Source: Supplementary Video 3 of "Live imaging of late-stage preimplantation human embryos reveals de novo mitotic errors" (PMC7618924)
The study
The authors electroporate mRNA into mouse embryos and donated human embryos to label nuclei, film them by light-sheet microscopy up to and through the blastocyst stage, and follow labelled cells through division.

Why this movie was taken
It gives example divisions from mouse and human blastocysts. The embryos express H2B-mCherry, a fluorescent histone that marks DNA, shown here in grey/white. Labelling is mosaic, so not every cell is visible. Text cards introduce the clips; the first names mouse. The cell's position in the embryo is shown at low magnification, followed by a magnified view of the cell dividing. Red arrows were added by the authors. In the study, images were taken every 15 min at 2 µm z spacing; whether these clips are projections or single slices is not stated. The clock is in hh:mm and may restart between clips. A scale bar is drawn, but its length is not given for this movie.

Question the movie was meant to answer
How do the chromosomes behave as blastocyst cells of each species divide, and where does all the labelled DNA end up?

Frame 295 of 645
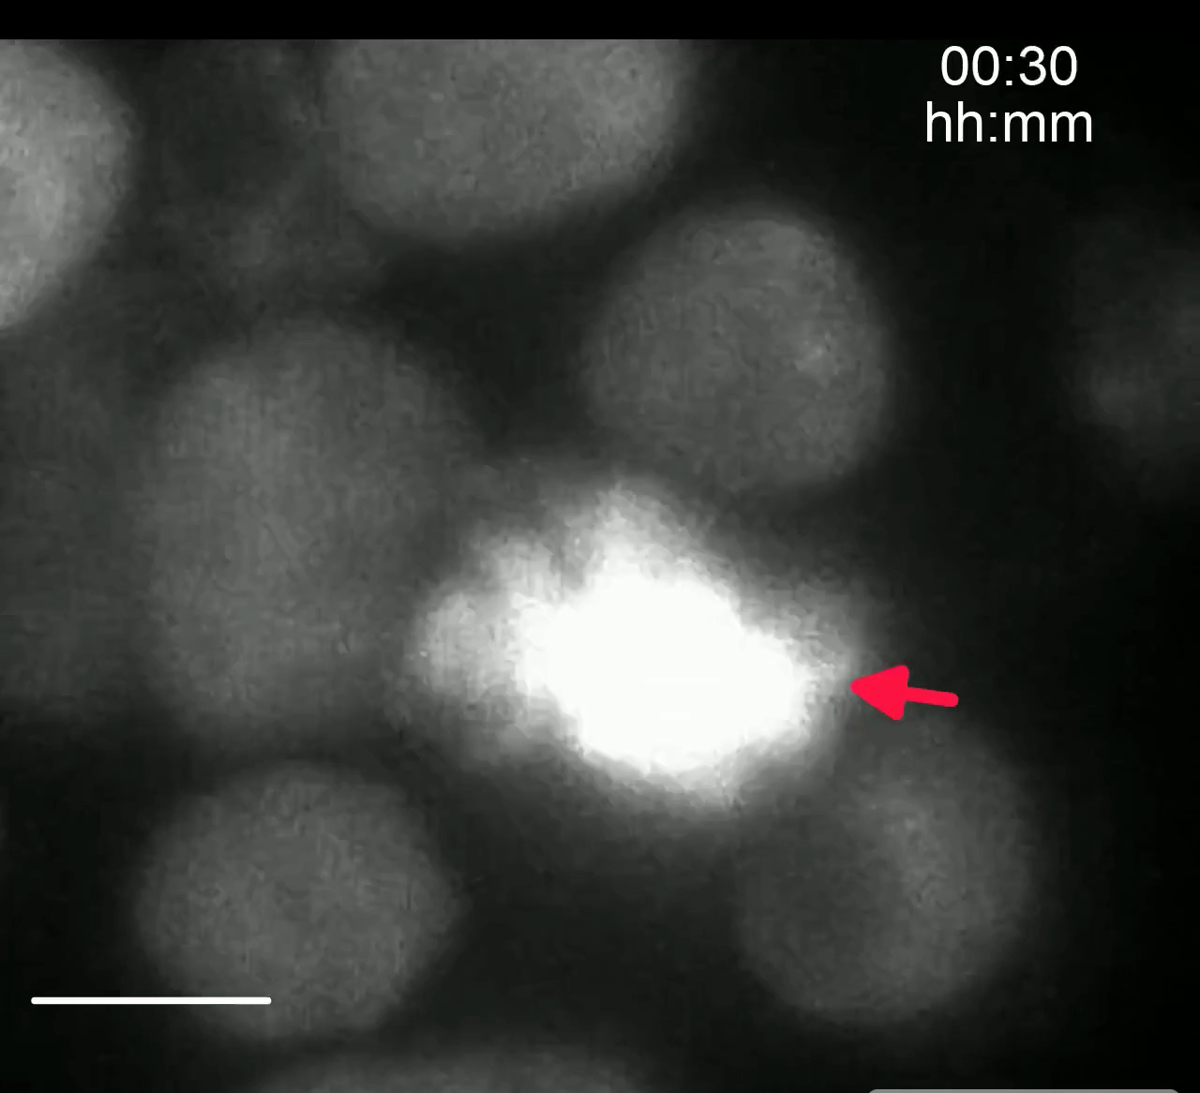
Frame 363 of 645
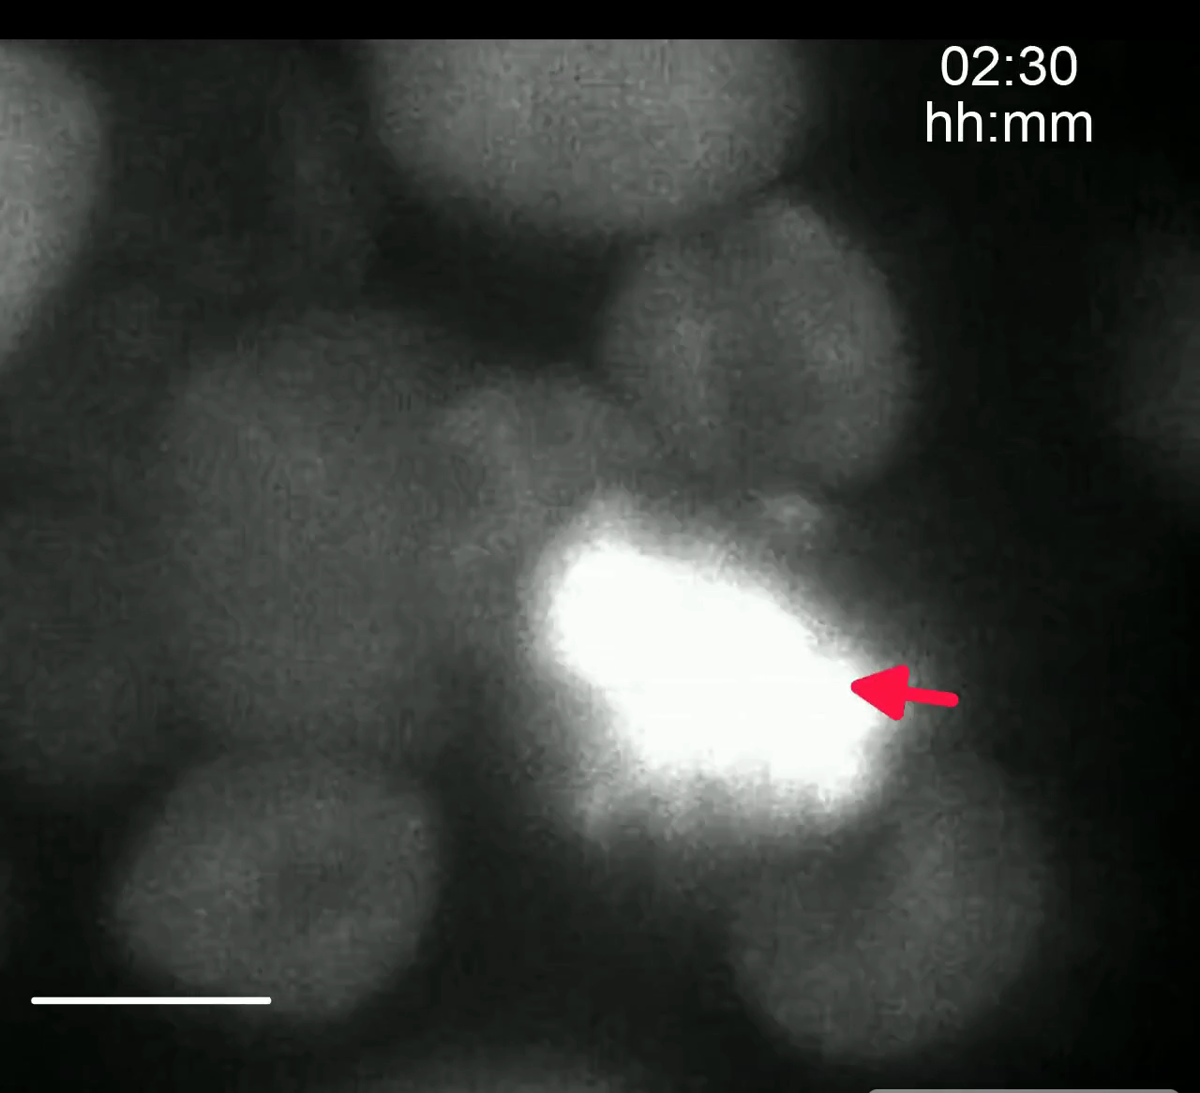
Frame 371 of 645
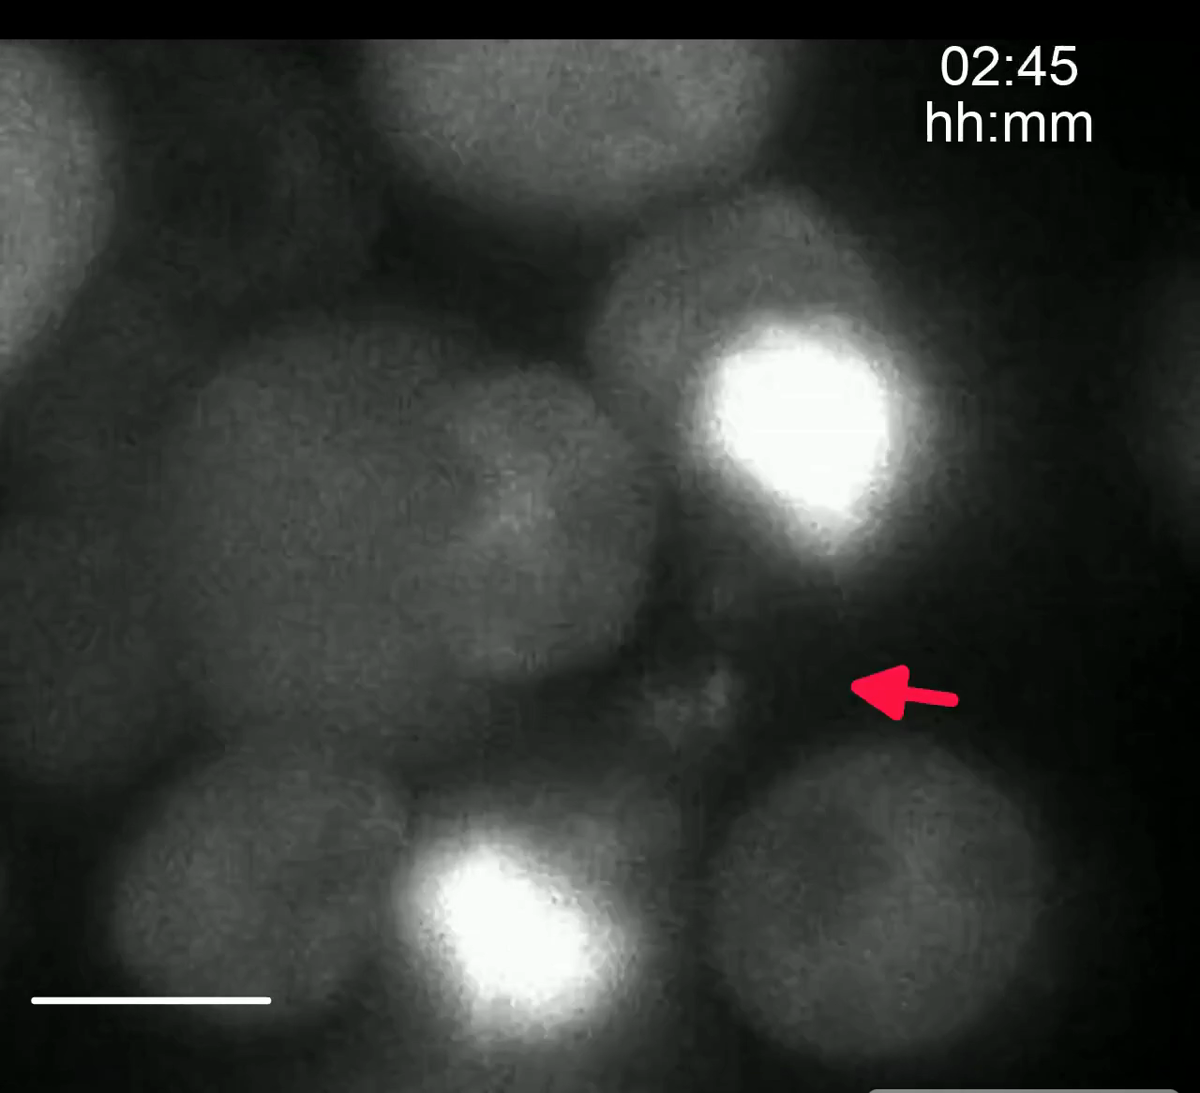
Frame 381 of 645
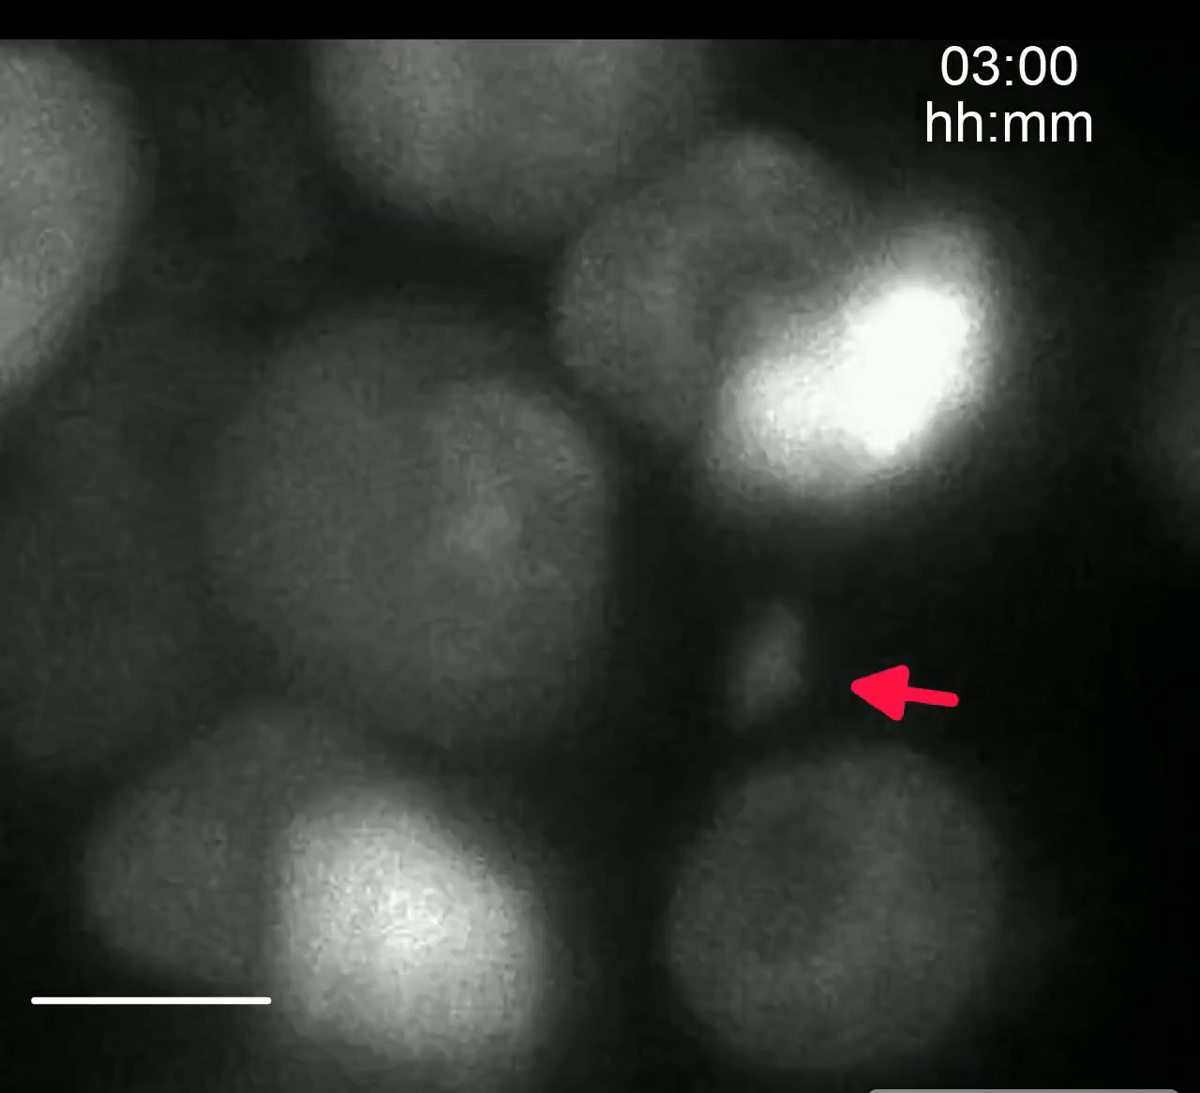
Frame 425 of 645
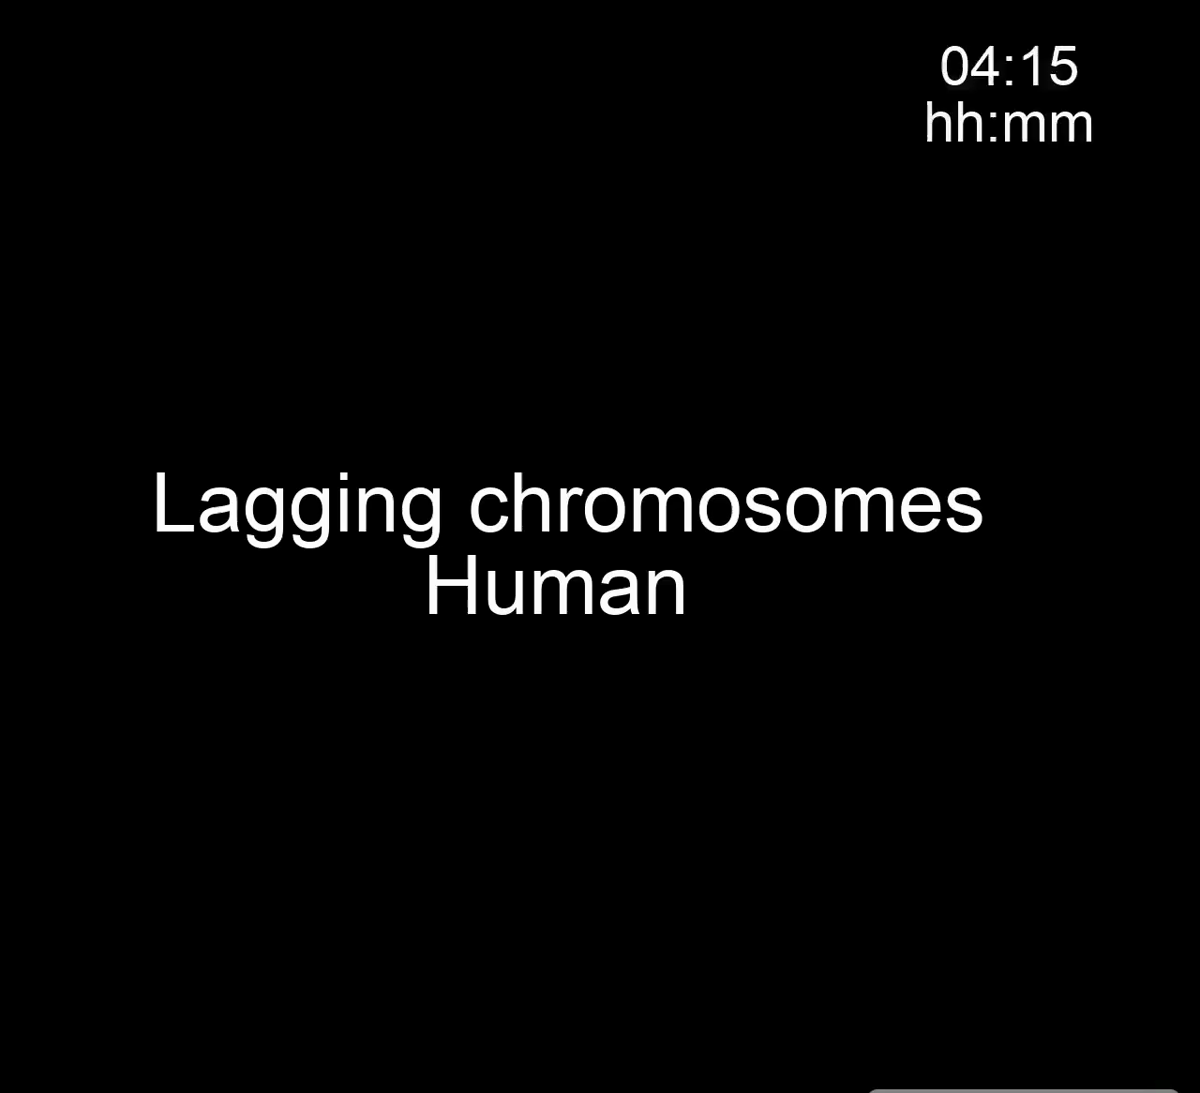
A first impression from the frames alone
The body off the plate and the midzone laggard may be two different pieces of DNA, so this division may hold two errors. Seen: in frame 363 a small dim body lies off one face of the plate, toward the future pole. In frame 371 the upper sister set sits just beyond that place, so the set's path runs over the body. The two-lobed laggard lies instead near the old plate centre, most of a nuclear width from where the body was. Inference: if they are the same object, it moved back toward the equator while the sister sets moved poleward. More simply, the polar body may have been swept into the upper daughter, with both sisters if it was an unaligned chromosome, while a second chromatid or fragment lagged. Established: mouse embryos can enter anaphase with an unaligned chromosome (PMC10965688, cited in my notes). The micronucleus would then be only the visible part of the error, and the daughter's main nucleus could hide a gain.

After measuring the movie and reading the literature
Stray DNA near spindle pole before lagging chromosome
In one slow mouse blastocyst division (1 of 1 cell), a small piece of DNA stands off the chromosome plate towards a future pole in the last picture before the daughters separate, and a lagging piece then sits mid-way between them, but the movie cannot show whether these are one piece or two.

This report rests on one mouse cell and one division. The decisive tests (a track through anaphase, the z-stack, chromosome counts) cannot be run on this movie, and a search for a partner body on the opposite plate face found no separate peak.

The cell condenses its chromosomes by about 00:45 and still holds a plate at about 02:45. The paper gives a mean mouse mitosis of about 50 minutes, so this division is unusually slow.

The first reader's body is really in the picture. It is a knob on the plate shoulder, then a stalked knob, then a separate oval in the last plate image. There it lies 184 pixels, about 7 micrometres, from the plate centre and almost on the axis along which the sisters later separate. Two cautions apply. It is clearly separate in one image only, and smaller bumps were present on the same face in images 5-7, so it may have grown from one of them, or come into view from another plane. The clock also lags the picture, so frame 363 is probably 02:45.

In the next image the sisters are 21-24 micrometres apart and a two-lobed laggard sits midway, 8-9 micrometres from where the body was. The body's old place is covered by the bright upper sister. A rounded small body remains to the end of the clip.

One piece or two? The movie cannot say. The body may have been swept into the upper daughter. Or it may have returned to the plate before anaphase, within a gap of up to 15 minutes, and then lagged; it need not have moved against the sisters. Brightness does not help, because the plate is saturated. I put two pieces at about 40% and one at about 35%. A hidden gain in a daughter is possible and untested.

Elsewhere, 0 of 4 opened movies repeats the sequence. One Video 4 mouse cell sheds bodies from a compact plate hours into mitosis but never divides; 4 of 4 comparison plates, two mouse and two human, have no detached body. Scattering after long metaphase is known in cultured cells; whether it applies here is untested.

The paper reports misalignment and lagging and links them, but the passages read do not describe this body. No figure could be opened. Anaphase with misaligned chromosomes is already described in mouse embryos. This is a further example of a known kind.

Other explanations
1. Same object, a late-aligning chromosome that then lags: about 35%. For: time gap up to 15 min. Against: it must travel 8-9 um before an anaphase that has already put the sisters 21-24 um apart in image 12; no track.
2. Plate arm tip only: about 10%. For: continuous with the plate in images 9-10; similar bumps in images 5-7. Against: separate peak in image 11.
3. Neighbour's nucleus or out-of-plane DNA: about 10%. For: near the neighbour's edge, z handling unknown. Against: linked to the plate by a stalk in image 10.
4. Pre-existing micronucleus: about 4%. None seen in images 0-2, but one could be out of plane.
5. Noise or compression: about 1%; three distinct images.

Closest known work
Nearest: PMC7618924 (source; opened in part) reports misaligned and lagging chromosomes in mouse and human blastocysts and links them. Left as new: only the timing and position of a body off the plate in this one cell, and its unusually long mitosis.
PMC10965688 (opened in part): rare chromosomes off the plate in mouse zygotes and 2-cell embryos, one case with Mad1 signal kept into anaphase entry; cites work that congression defects are ignored in morula and blastocyst. Earlier stages; no separate laggard in the passages read.
PMC10889803 (review, opened in part): misaligned chromosomes do not delay anaphase in mouse morulae; long mitosis may weaken cohesion.
PMC3149067 (opened in part): extended metaphase makes chromosomes scatter by uncoordinated cohesion loss. Similar late timing; cultured, perturbed cells that mostly do not reach normal anaphase.
PMC10082326 (review, opened in part): misaligned chromosomes can missegregate without lagging and form micronuclei.
PMC10035514 (one passage opened): misaligned chromosomes at anaphase onset are common in breast cancer cell lines.

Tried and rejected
Identity by brightness: values overlap, but the plate is clipped and no halo-only control was measured. Opposite-face partner, as separated chromatids would predict: weak shoulders near -160 px, no separate peak; a blob at (588,808) in image 11 scores 0.070 against 0.080 for the body. So the blob detector does not single out the body; plate arms score as high. Drift by neighbour registration: too coarse. Finding the body in image 12: its place is covered. My earlier statement that the plate face is clean in images 6-8 is withdrawn because of the bumps in images 5-7. A check returned nothing and was rerun as a check.

